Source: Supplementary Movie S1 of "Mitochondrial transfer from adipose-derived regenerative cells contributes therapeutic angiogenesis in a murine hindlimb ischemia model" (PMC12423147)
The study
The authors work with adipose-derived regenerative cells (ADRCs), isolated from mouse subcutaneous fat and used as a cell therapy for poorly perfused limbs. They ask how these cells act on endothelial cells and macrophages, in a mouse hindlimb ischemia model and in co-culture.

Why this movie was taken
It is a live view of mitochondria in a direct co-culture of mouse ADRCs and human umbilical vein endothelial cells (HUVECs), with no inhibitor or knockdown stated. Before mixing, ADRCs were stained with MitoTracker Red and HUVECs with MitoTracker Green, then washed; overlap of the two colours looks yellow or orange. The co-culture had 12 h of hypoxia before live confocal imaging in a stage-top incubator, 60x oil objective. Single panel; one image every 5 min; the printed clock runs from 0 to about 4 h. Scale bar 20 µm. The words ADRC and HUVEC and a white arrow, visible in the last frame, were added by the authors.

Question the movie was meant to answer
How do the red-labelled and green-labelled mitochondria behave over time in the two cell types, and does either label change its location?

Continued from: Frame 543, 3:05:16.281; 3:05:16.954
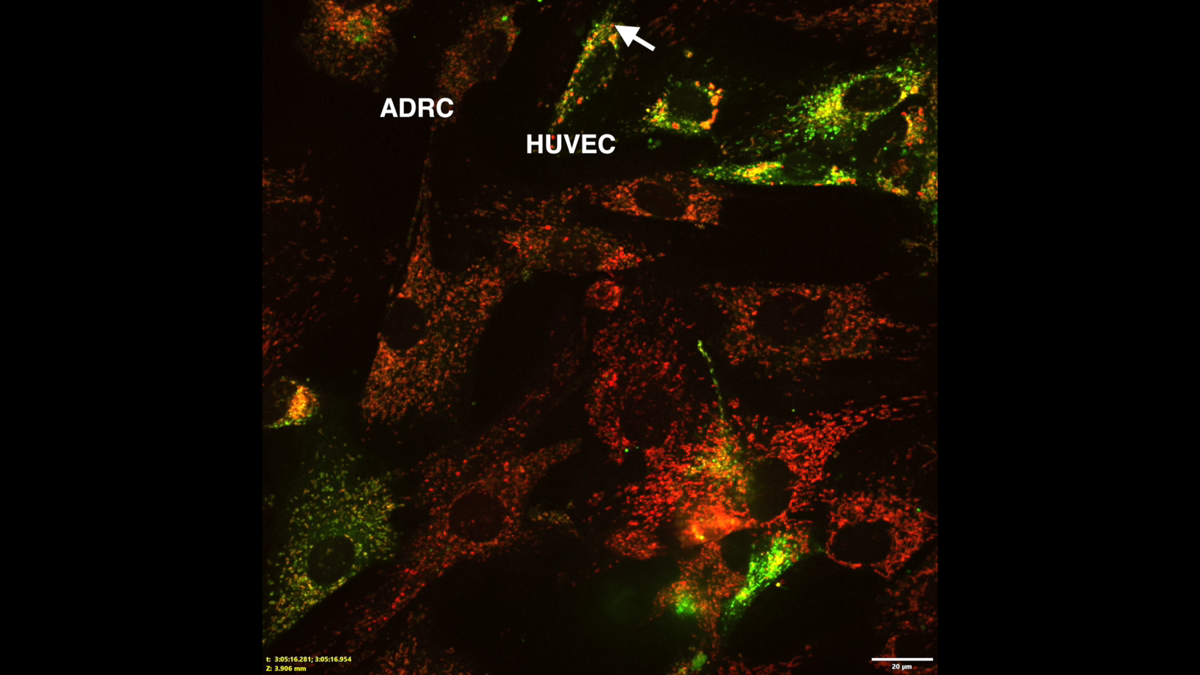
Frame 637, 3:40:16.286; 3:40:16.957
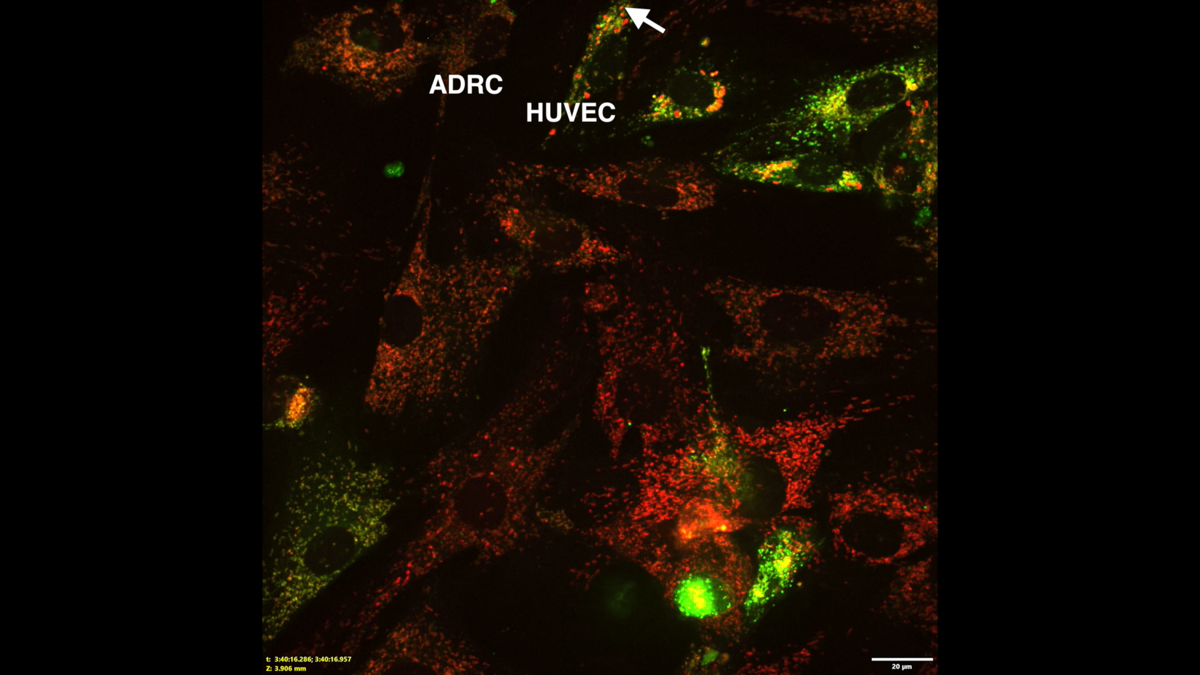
Green material on the contracted Red-rich cell reappears as a rounded, Green-bright body about 15 µm across. A Green haze had lain on this cell since it contracted and had faded by 3:00; it sharpens within about 10 min and the body has stayed there since, so it is more likely the same clump returning to focus than a new arrival. Red-rich mitochondria curve around part of it, which suits engulfment of a dying HUVEC or a large fragment, but a cell settling on top would look similar. The Green signal stays compact without spreading into the host's network. In the other Red-rich cell, which met a Green clump before 3:00, only a faint Green haze remains beside the nucleus.

The labelled HUVEC keeps drawing its rear mitochondria toward the arrow, and more rounded Red-rich bodies now show at that end and along its trailing side, still without a visible source. The slender cell labelled ADRC dims and withdraws toward the field's edge as its neighbour spreads into that space, mostly after 3:25, making new delivery from it to this HUVEC less likely.

The elongated Red-rich cell extends mitochondria about 13 µm in its direction of travel. The small ring repeatedly breaks open and partly re-forms. The Green-rich process keeps its length, while the Green-rich spindle gets stubbier.

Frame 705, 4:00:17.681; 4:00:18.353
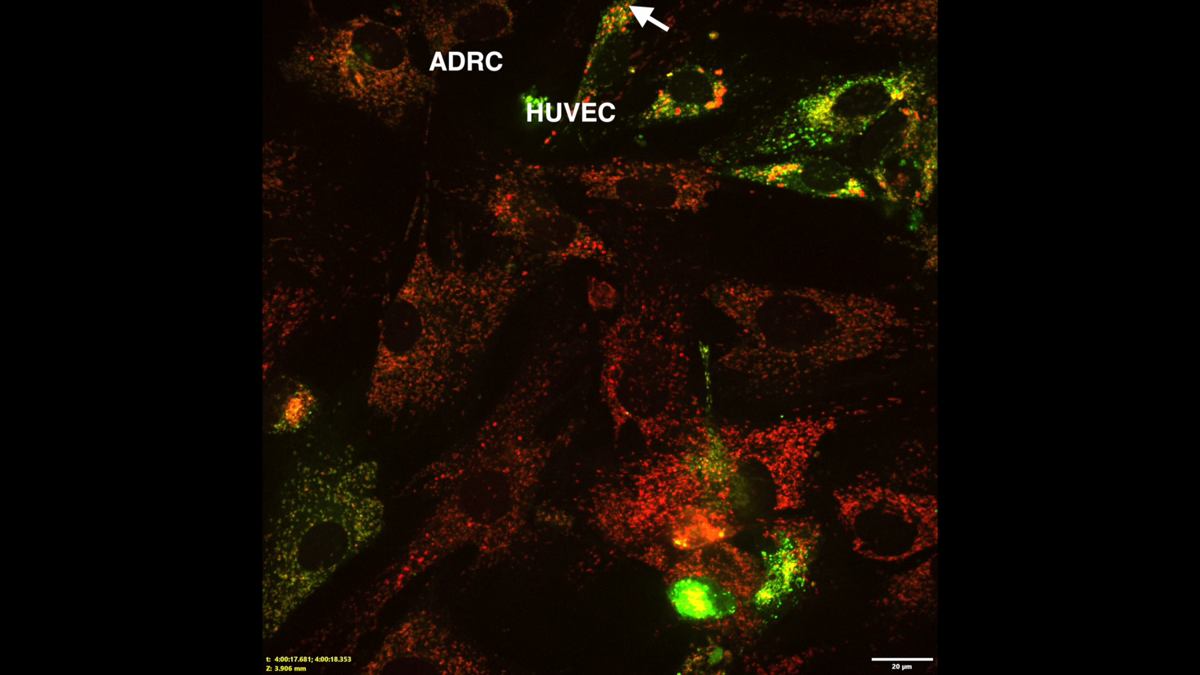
The rounded Green-bright body on the contracted Red-rich cell behaves more like a living cell settling than like engulfed material. Between 3:45 and 4:00 it stretches further, from nearly round to a tapering oval about 20 µm long, with a darker lobe that may be its nucleus. This weakens my engulfment reading, though a deforming internal body would look similar. Its dye still doesn't spread into the Red-rich network.

The Green-rich spindle loosens its mitochondria into separate grains as its lower end shortens, probably as the cell flattens and reorganises. The slender cell labelled ADRC has pulled back around its nucleus, leaving a fine strand and no approach to the HUVEC, whose mitochondria and Red-rich bodies gather further at the arrow. The cell that carried the ADRC label early on stays spread in place, its mitochondria now mostly short grains. The small ring closes up again. New Green clumps appear and vanish within one time point, as drifting debris would.

Double-labelled organelles persist, but I have followed none from one cell type into the other.

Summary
ADRCs and HUVECs move, reshape and divide their mitochondria while approaching and separating, and many cells carry both dyes from the start. An ADRC's thin process already lines Red-rich mitochondria up to a HUVEC's edge at 0:00; the row breaks, returns by 0:15, then drifts aside by 1:00, turns into beads by 1:35 and is gone by 2:05. Around 1:50–2:00 a large Red-rich cell contracts abruptly, and after 2:05 the HUVEC slims into a spindle and shifts its mitochondria toward its leading end.

The authors' ADRC label changes cells: from 2:20 it marks the slender neighbour, which retracts, while the ADRC labelled early stays and spreads.

Thread-like networks, still common at 1:35, are mostly grains by 4:00 in both cell types; in the early ADRC the longest threads roughly halve.

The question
The movie answers this partly. Both labels clearly change location within cells. Three events could be exchange. A Red-rich spot appears in the HUVEC's tip at 0:15–0:20 as the ADRC's row meets it, and stays until at least 1:05 after the row moves off. Red-rich bodies then accumulate in that HUVEC and its neighbour, from roughly 12 µm² each at 1:35 to about 27 and 41 µm² by 4:00, but not in an isolated HUVEC. And a Green clump breaks into specks within a Red-rich cell at 2:55–3:00, which looks like engulfment of debris. I followed no organelle across. Red signal was already in HUVECs at 0:00, and Green in ADRCs, and MitoTracker dyes can cross between cells without mitochondria (PMC13030966, PMC10917768). Overlap, fading Green, five-minute sampling and missing membrane markers leave transfer, its direction and its route unproven.

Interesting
1. Mitochondria become granular in both cell types between 1:35 and 4:00. I am confident of the change, not its cause; it may reflect reoxygenation, lasting hypoxic damage or light stress, since exciting red mitochondrial dyes alone reshapes fibroblast mitochondria (PMC11853634). Compare sparsely imaged and normoxic cultures, and inhibit Drp1.

2. Red-rich material gathers into compact bodies beside nuclei in two neighbouring HUVECs, mostly after 1:35. These could be acquired mitochondria kept apart from the host network, mitophagy, or dye in lysosomes. I am fairly sure of the clustering and unsure of its origin. Use genetically encoded mitochondrial tags, LAMP1 and mouse-specific mtDNA probes, with HUVEC-only controls.

3. The long Green-rich process keeps its tip nearly fixed for four hours while its mitochondria thin and its base dims. It may be an anchored protrusion or a retraction fibre slowly emptied of organelles. Its persistence is clear; its identity is a guess. Membrane, actin and tubulin labels, with adhesion staining, could distinguish these.

